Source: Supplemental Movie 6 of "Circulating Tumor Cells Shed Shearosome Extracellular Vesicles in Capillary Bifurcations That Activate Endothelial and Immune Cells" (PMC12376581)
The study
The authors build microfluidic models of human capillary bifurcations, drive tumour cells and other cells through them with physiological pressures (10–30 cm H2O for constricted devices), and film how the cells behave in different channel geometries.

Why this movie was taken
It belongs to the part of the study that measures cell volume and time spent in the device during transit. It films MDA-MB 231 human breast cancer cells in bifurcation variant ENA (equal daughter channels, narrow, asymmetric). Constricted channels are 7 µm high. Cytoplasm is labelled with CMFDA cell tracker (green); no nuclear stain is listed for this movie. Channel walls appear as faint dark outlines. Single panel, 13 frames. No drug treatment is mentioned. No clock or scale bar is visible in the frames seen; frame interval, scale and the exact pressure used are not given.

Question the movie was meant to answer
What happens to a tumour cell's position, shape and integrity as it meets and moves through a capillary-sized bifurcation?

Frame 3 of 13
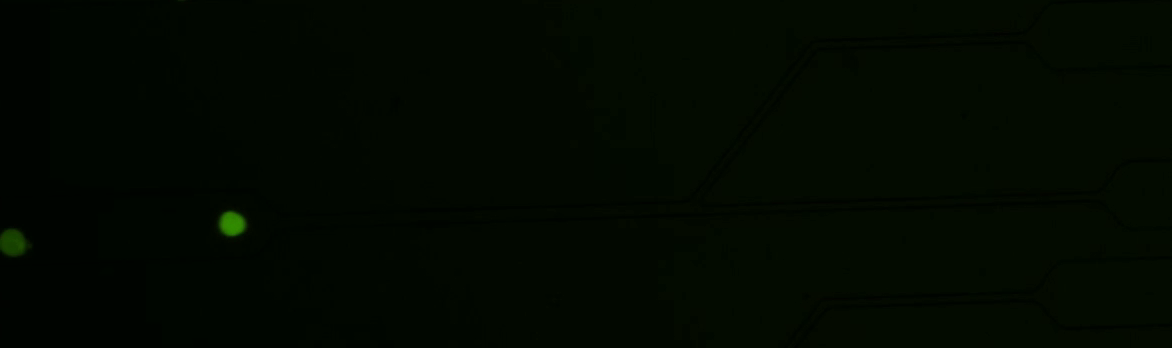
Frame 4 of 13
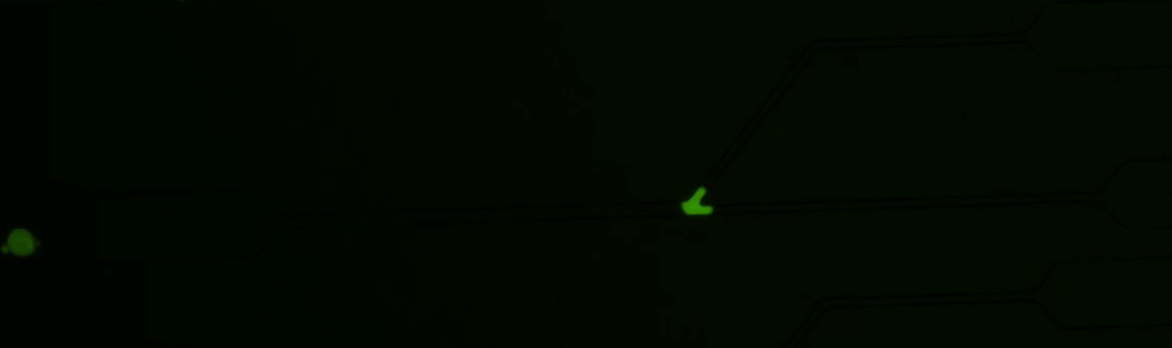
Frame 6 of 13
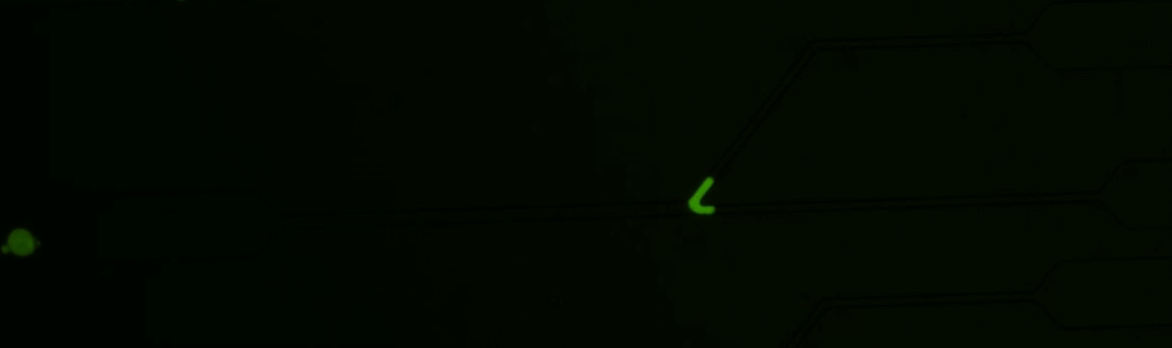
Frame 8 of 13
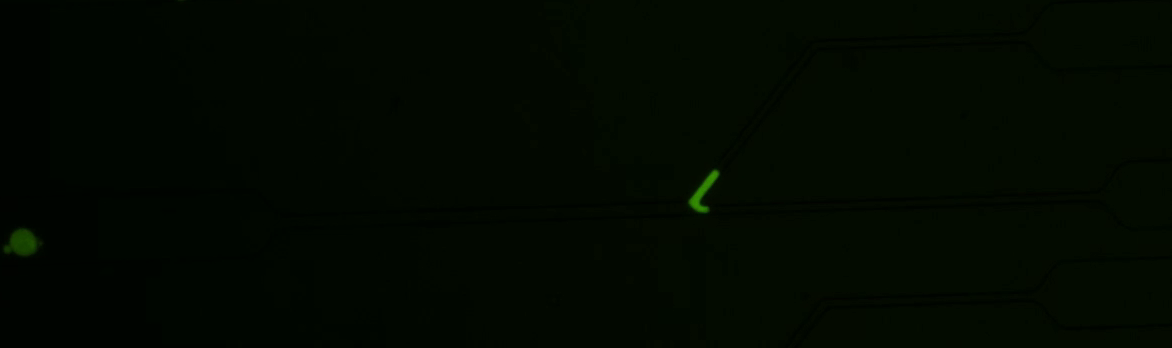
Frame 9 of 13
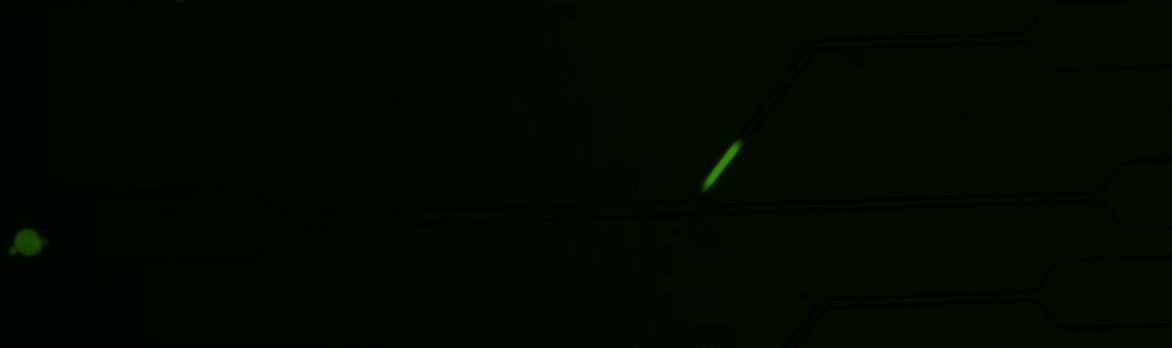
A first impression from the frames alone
Fork escape looks like a self-amplifying tug-of-war: the longer arm gains as the shorter arm loses. Seen: the arms start nearly equal (frame 4). The angled arm lengthens while the straight arm first stalls, then retracts, slowly in frames 6-7 and faster in frames 7-8, and is gone by frame 9. By eye, the combined arm length stays roughly constant from frame 6 to the rod of frame 9, so the cell seems to be transferred around the divider rather than stretched. Inference: this resembles an instability, like a rope slipping over a pulley, in which a small initial difference grows. One possible feedback is sealing: a shorter arm leaks more fluid past its sides and holds less driving pressure, while the longer arm seals better and is pushed harder. The alternatives are active cortical contraction of the short arm, or a nucleus entering the angled arm and dragging the rest. If feedback dominates, dwell time should depend mainly on how evenly the cell splits at first contact, and the most even splits should be the ones that stall longest and risk shedding. With so few frames, true exponential growth cannot be shown.

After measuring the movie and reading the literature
Tumour cell slips off a capillary fork
One tumour cell hung across a capillary fork first pushed into both branches, then drained faster and faster from one into the other, while a second cell upstream stopped when the fork was plugged and crept forward again as the losing arm thinned.

A tumour cell pushed against a capillary fork can shed a piece or slip away whole. In this movie one cell slips away. The reader saw it drain round the divider from one branch into the other and proposed a self-amplifying tug-of-war.

What could not be tested comes first. There is one cell, no nuclear stain, no tracer and no drug, so cause is open. The rule that the longer arm wins was checked in four measurable cells and held in two.

The shape change is real. The straight arm measures 25, 27, 27, 25 and 21 pixels in frames 4-8 and is gone in frame 9; the angled arm grows from 28 to 50 and then 85. No fragment is lost. Both arms lengthen at first, filled from the parent channel, so the contest begins only at frame 6. The arm difference fits an exponential over four points and then misses frame 9.

The movie also holds a rough flow meter. A second cell upstream is still, to about 0.1 pixel, while the fork is plugged, then creeps about 0.5, 1.7 and 5 pixels as the straight arm withdraws. Scaled by the freed cell's later travel, more volume passes than the cell displaces. The losing arm thins meanwhile and the winning arm does not. I infer a leak along the losing arm. Against this, leak and withdrawal begin together, the second cell failed to move in frames 4-5 when a small step was expected, and it may have been stuck briefly.

Other movies limit the claim. In Movie 2 the angled arm is twice as long, sheds, stays slightly longer and loses, with the nucleus going the other way. In Movie 7 both arms creep forward until the longer one sheds. In Movies 2 and 3 the losing tip advances while its content drains, unlike here; counted by content, the smaller share loses in all three cells followed to escape, but in those two the winning channel is wider.

The paper uses this movie as a non-shedding example and reports volume and residence time. Figure 1C shows an arm vanishing, unanalysed. Supplementary figure images could not be opened. The nearest paper opened describes neutrophil-like cells resolving two competing fronts; droplets leaving a fork unbroken are another relative.

I keep a sound observation in one cell and a plausible, unproven leak. Beads in both daughters, filmed fast, would show whether leak precedes withdrawal.

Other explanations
1) Nucleus or cell bulk entering one arm: about 20%. For: in Movie 2 the nucleus moves along the straight arm (19 to 37 px, frames 1-16) before the longer angled arm is lost. Against: no nuclear stain here; that straight daughter is wider. 2) Active cortical contraction: about 12%. For: path length falls slightly at release. Against: escape coincides with returning flow; no perturbation, so not excluded. 3) Unequal resistance or angle choosing the winner: about 15%; one event cannot separate it, and it alone could explain Movies 2 and 3. 4) Artefact: about 3% for the shape change. Uneven frame spacing could fake acceleration; the follower/tip ratio is immune, but that ratio rests on one sub-pixel and one 1.7 px step.

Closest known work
Nearest, PMC10150694 (opened, passages): HL60 cells with two competing fronts; one retracts, commitment is late and early asymmetry is not amplified, with mechanical coupling. Same: two arms, one withdraws. Differs: active migration, no pressure plug. PMC6187458 (opened, passages): an unbroken droplet leaves a bifurcation by the lower-resistance branch; no leak measured in passages read. PMC13197843 (opened, passages): same group, clusters dissociating at these forks; no arm kinetics in passages read. PMC11480766, PMC7220926 (abstracts only): lingering red cells; a first neutrophil's hydraulic resistance redirects the next. PMC11042361 (not opened): preprint of the source. Left as new: in one passively driven tumour cell, arm kinetics together with a flow signal from an upstream cell.

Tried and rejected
Exponential law: not shown (frame 9 misses). Constant-speed withdrawal: rejected only if frames are evenly spaced. Longer-arm rule: Movie 2 angled 148 vs straight 73 px, then 7-8 px longer after shedding, yet lost; Movie 7 left arm about 146 vs 104 px by image extents, creeps forward 5 and 3 px, then sheds. Losing tip always withdraws: rejected; in Movies 2 and 3 the losing tip advances while its content drains, until it sheds, unlike the main movie. Movie 2 automated angled length fails after frame 18; content share used instead, and its cut includes part of the hub. Movie 1 crops missed the angled arm. First follower check crashed, rerun as a check. Follower image patches are partly identical between frames from video compression (46-62% of pixels, 4-7), so its stillness is reliable only to about 0.1 px.

